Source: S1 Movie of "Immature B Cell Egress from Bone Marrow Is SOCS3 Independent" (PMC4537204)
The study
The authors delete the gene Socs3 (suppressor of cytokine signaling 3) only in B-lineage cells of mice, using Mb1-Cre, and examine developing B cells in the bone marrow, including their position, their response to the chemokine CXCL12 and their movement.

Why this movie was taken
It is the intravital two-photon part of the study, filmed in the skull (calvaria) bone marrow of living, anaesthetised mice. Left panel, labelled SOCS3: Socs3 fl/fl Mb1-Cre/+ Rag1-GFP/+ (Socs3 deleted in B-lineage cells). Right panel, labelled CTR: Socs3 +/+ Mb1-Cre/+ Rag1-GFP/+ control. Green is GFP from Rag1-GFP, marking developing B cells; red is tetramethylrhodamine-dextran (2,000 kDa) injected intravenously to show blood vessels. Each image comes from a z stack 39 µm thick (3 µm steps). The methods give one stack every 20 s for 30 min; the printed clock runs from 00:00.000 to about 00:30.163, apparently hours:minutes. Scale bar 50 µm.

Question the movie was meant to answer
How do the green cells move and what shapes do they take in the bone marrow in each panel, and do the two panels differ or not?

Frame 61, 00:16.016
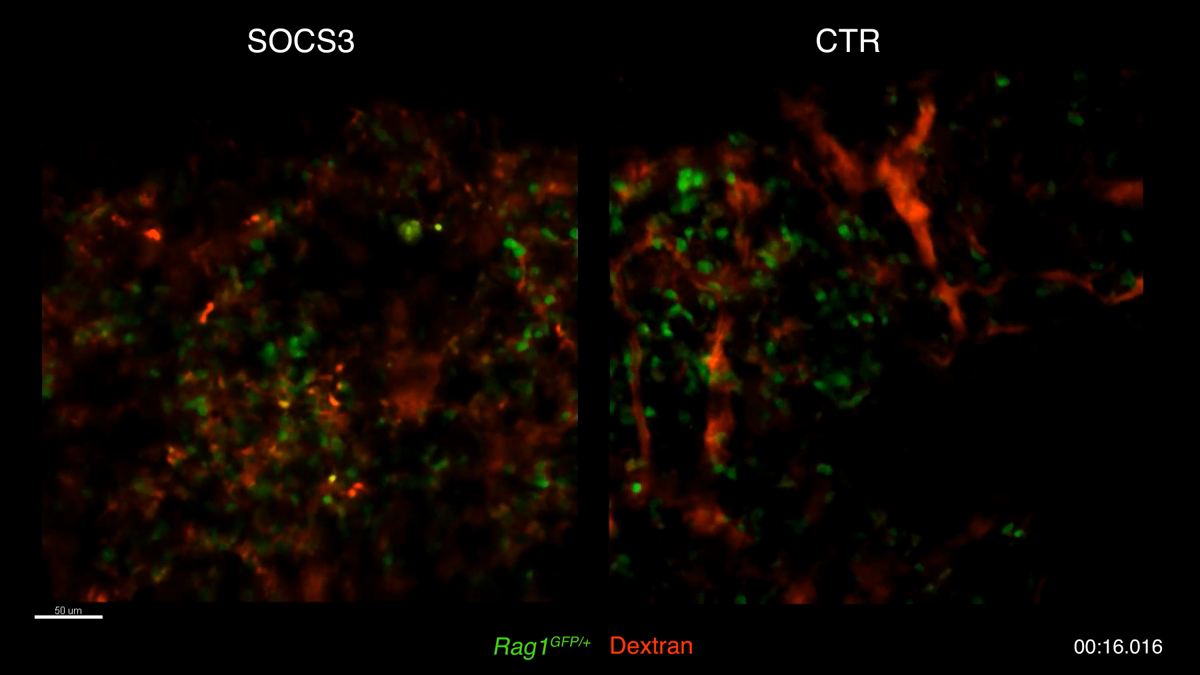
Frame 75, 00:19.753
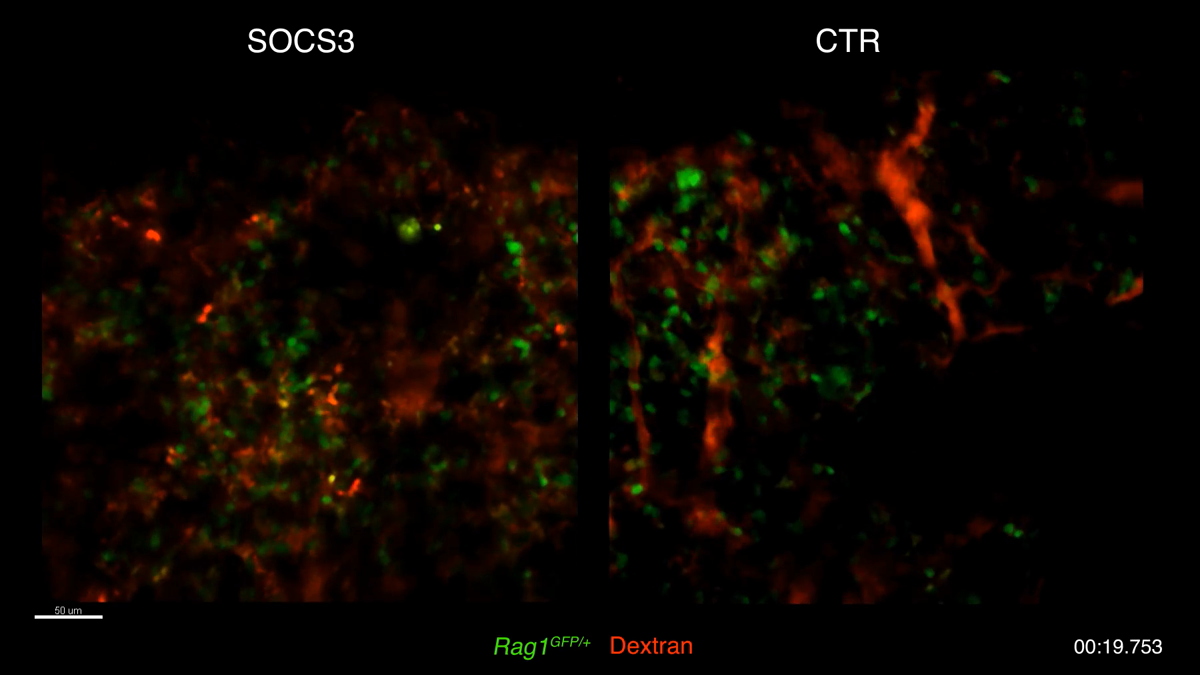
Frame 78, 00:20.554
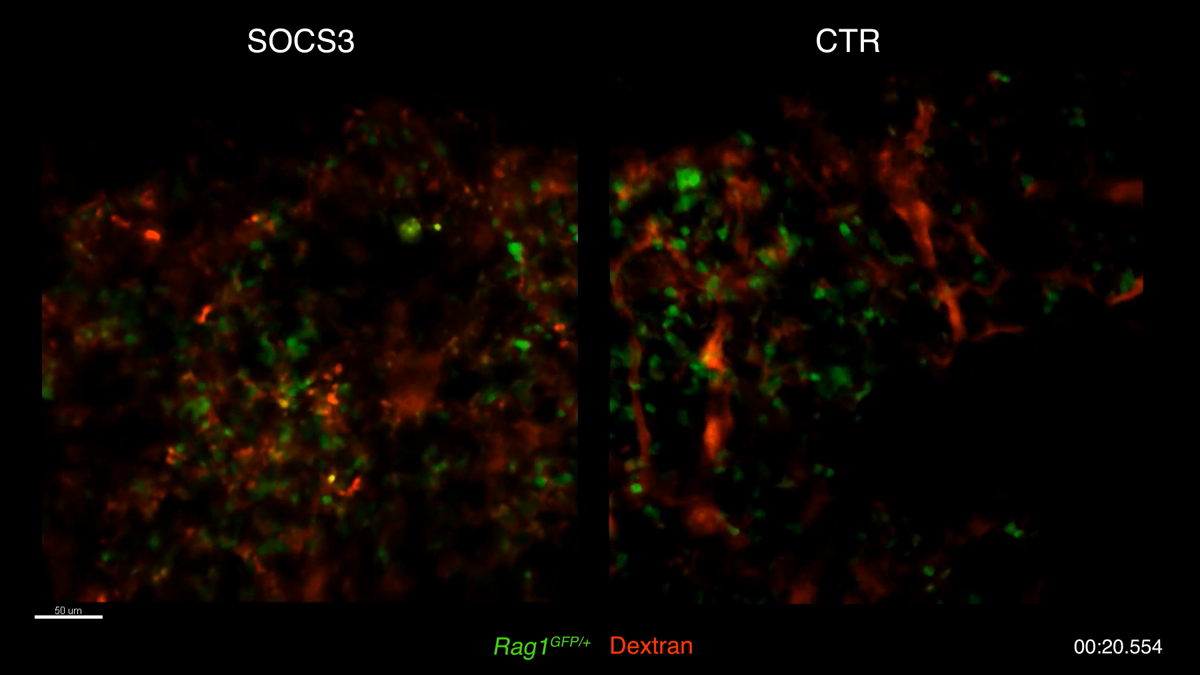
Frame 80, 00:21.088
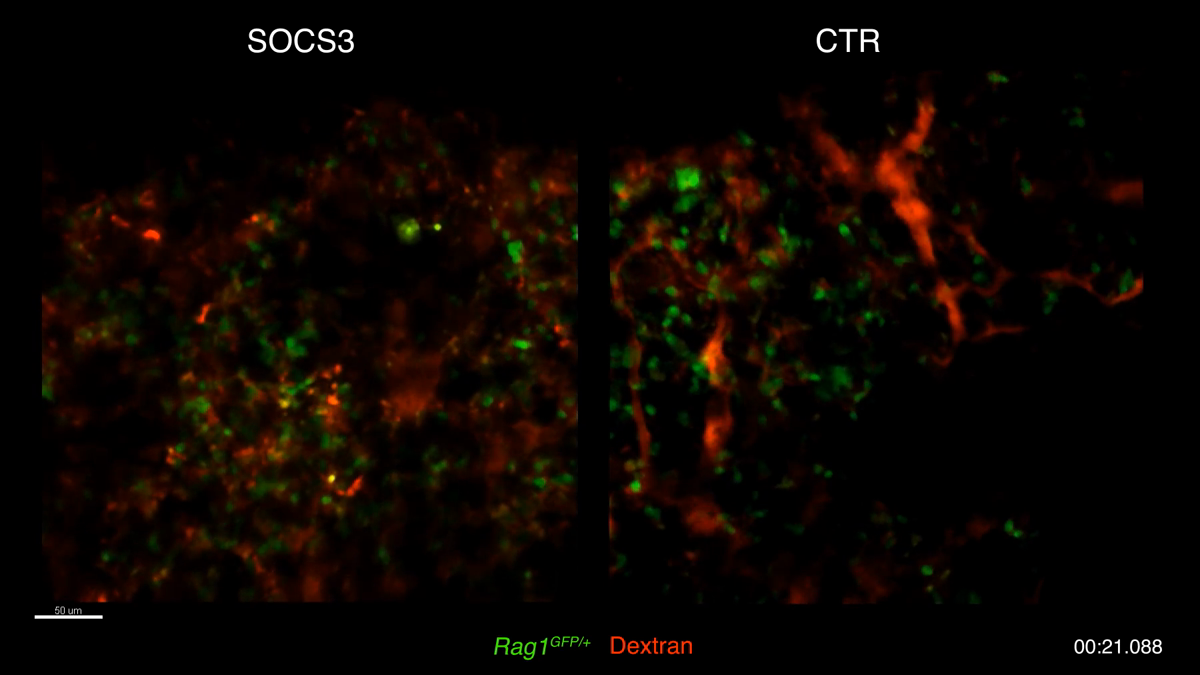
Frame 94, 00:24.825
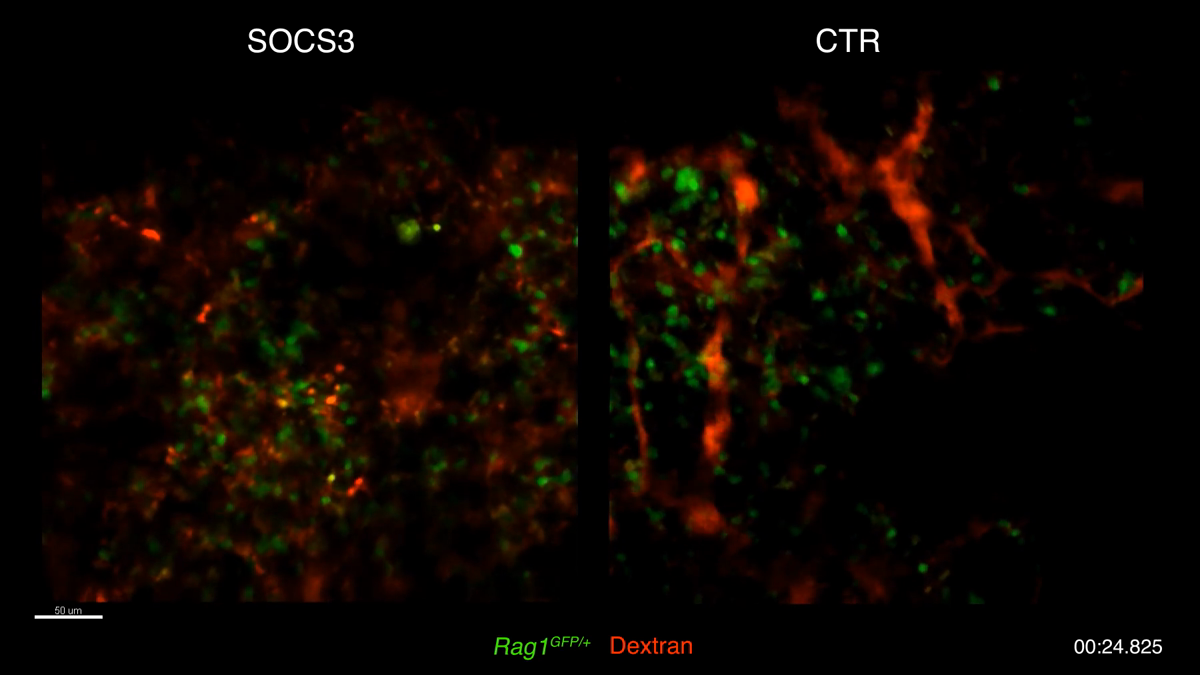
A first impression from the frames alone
The forked sinusoid loses and regains plasma signal, independently of the vertical sinusoid. Seen: one arm is faded by frame 75, and at frame 78 the trunk and both arms are dim and patchy. All are bright again at frame 80. An earlier, milder dimming occurs around frame 23. The vertical sinusoid is bright at frame 78, so the two systems are out of phase. Inference: cell-rich and plasma-rich blood may alternate through connected branches, perhaps through an upstream valve-like constriction or a leukocyte plug. This would repeatedly change flow and shear where B-cell precursors reside.

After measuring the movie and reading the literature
Marrow vessels briefly lose dye, then refill
In the skull marrow of one control mouse, part of a forked blood vessel and a thin vessel about 0.2 mm away dimmed at nearly the same times in four brief episodes and then refilled with plasma dye, most likely because blood richer in cells displaced the dyed plasma, although no blood cell was labelled.

What the claim most needs cannot be tested here: no blood cell is labelled, one stack takes about 20 s, only projections are available, and there is one field. Dye loss is seen; its cause is inferred.

Dextran marks plasma and is excluded from blood cells, so a vessel that darkens has left the focus, lost its lumen or filled with cells. The first reader's dimming is real. The left arm of the control fork falls from 1.03 to 0.45 of its median between frames 73 and 78; trunk head and right arm fall to 0.45 and 0.56 at frame 78; all recover at frame 79. This whole-fork loss is one event. At frame 23 mainly the left arm and junction edge dim. The vertical sinusoid is uncorrelated, not out of phase.

Four arm episodes occur. In 4 of 4, a transverse vessel about 235 um away dips within one stack, and in 3 of 4 in the same stack; the count varies a little with threshold, and looser thresholds add one unmatched transverse dip. I had chosen these regions after seeing the events, so I tested all 1,126 pairs of distant vessel blocks: this pair ranks first, at 0.65 against a 99th percentile of 0.39. The correlation survives removing the two prompting episodes, at 0.40. A period near four minutes fails an autocorrelated null.

Loss of focus is unlikely: green landmarks in the fork region keep 0.96-1.02 of their brightness in all four episodes, though haze near the vessel falls somewhat. The trunk and right arm do not narrow, and the trunk is mottled at frame 78, as crowding by cells would give. Two episodes darken the same junction edge (r 0.59); the other two do not match that map. Vessel texture was not frozen, so full stasis is not supported. The apparent advance, roughly 2 um/s, is far below published sinusoid speed, favouring a shifting flow boundary.

Altered flow or red-cell partitioning out of view is the likeliest cause; an unseen plug or constriction remains possible. Effects on shear or B-cell precursors were not measured.

The paper uses dextran only as a vessel marker; none of its four figures shows vessel dynamics. The nearest opened work describes brief capillary stalls in brain and red-cell partitioning at bifurcations. The most relevant marrow-flow paper was unavailable. This is a measured new case of a known kind, from one mouse.

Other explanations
1. Fork tilts or moves out of the stack: about 5%. Against: registration shift 0 px at f76->78; green landmarks in the fork region have medians 0.97 (n=16), 1.02 (19), 0.98 (12), 0.96 (12) and 1.01 (13) at f4, f23, f76, f78 and f90; 3 landmarks within 30 px of the vessel keep 1.005 at f78. For: haze falls 13.7 to 10.6 and landmarks near the left arm read 0.95 at f78 (n=5), far smaller than a 55% loss. Depth is projected, so a slice-specific loss is not fully excluded.
2. Laser, detector, display fault or overhead shadow: about 2%. Against: vertical sinusoid, left panel and nearby green steady.
3. Collapse or constriction of the imaged segments: about 9%. Against: trunk and right arm do not narrow. Left-arm and transverse widths are unreliable when dim, so collapse of those two is not excluded. An unseen upstream constriction is a possible cause under the best explanation.
4. Leukocyte plug, platelet aggregate or megakaryocyte protrusion: about 12%. Would explain sudden release; none is seen or labelled, and two sites dim 235 um apart. May coexist with the best explanation.
5. Loss of circulating dextran: about 1%; full recovery at f79. The right-edge vessel fades slowly throughout, a separate trend.
6. Chance pairing: about 1%; top of 1,126 pairs, beyond circular shifts.

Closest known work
Nearest opened: PMC10495839 (passages): spontaneous stalls of brain capillaries seen as stationary RBC shadows in dextran, mostly under 8 s. Same: brief spontaneous disturbance read from dextran. Different: brain capillaries, true stalls; here wider marrow vessels, dimming for up to about a minute, stasis not shown.
PMC7156750 (passages): same tissue and dye type; sinusoid velocity 0.2 +/- 0.1 mm/s, RBC density 44.8 +/- 6.9%; norepinephrine slows flow. Averages or drug effects; no spontaneous dextran loss in the passages read.
PMC6750893 (passages): RBC partitioning at bifurcations causes haematocrit heterogeneity and fluctuation; brain, measured and simulated.
PMC6211653 (passages): megakaryocyte protrusions in marrow sinusoids, a possible obstruction.
PMC2823786 and PMC11293686: B-cell egress and thymus flow; nothing on intermittency in the passages read.
PMC5318670 (Bixel 2017, marrow flow dynamics): attempted, not in the open collection, so the most relevant paper is unchecked. Classical accounts of intermittent marrow sinusoid flow are remembered, not tested.
Left as new: only the local pattern, two skull-marrow vessels losing dye at nearly the same times in 4 episodes of one field.

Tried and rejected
Global brightness or file fault: rejected. Focus or drift: rejected for all four episodes as far as a projection allows. Whole-fork recurrence: not found, 1 of 4. Strict simultaneity: not found, same stack in 3 of 4, and one unmatched transverse dip at f33-35 with looser thresholds. Periodicity: apparent by shuffling, rejected with an autocorrelated null. Antiphase with the vertical sinusoid: not found. One spatial pattern in all four episodes: not found, only f23 and f76 match. Frozen-shadow stall test: not frozen, inconclusive. SOCS3 panel: no repeat, but not a valid negative. Other vessels also fluctuate, e.g. one segment surging to about 1.9 at f94, so the fork is not unique in varying.

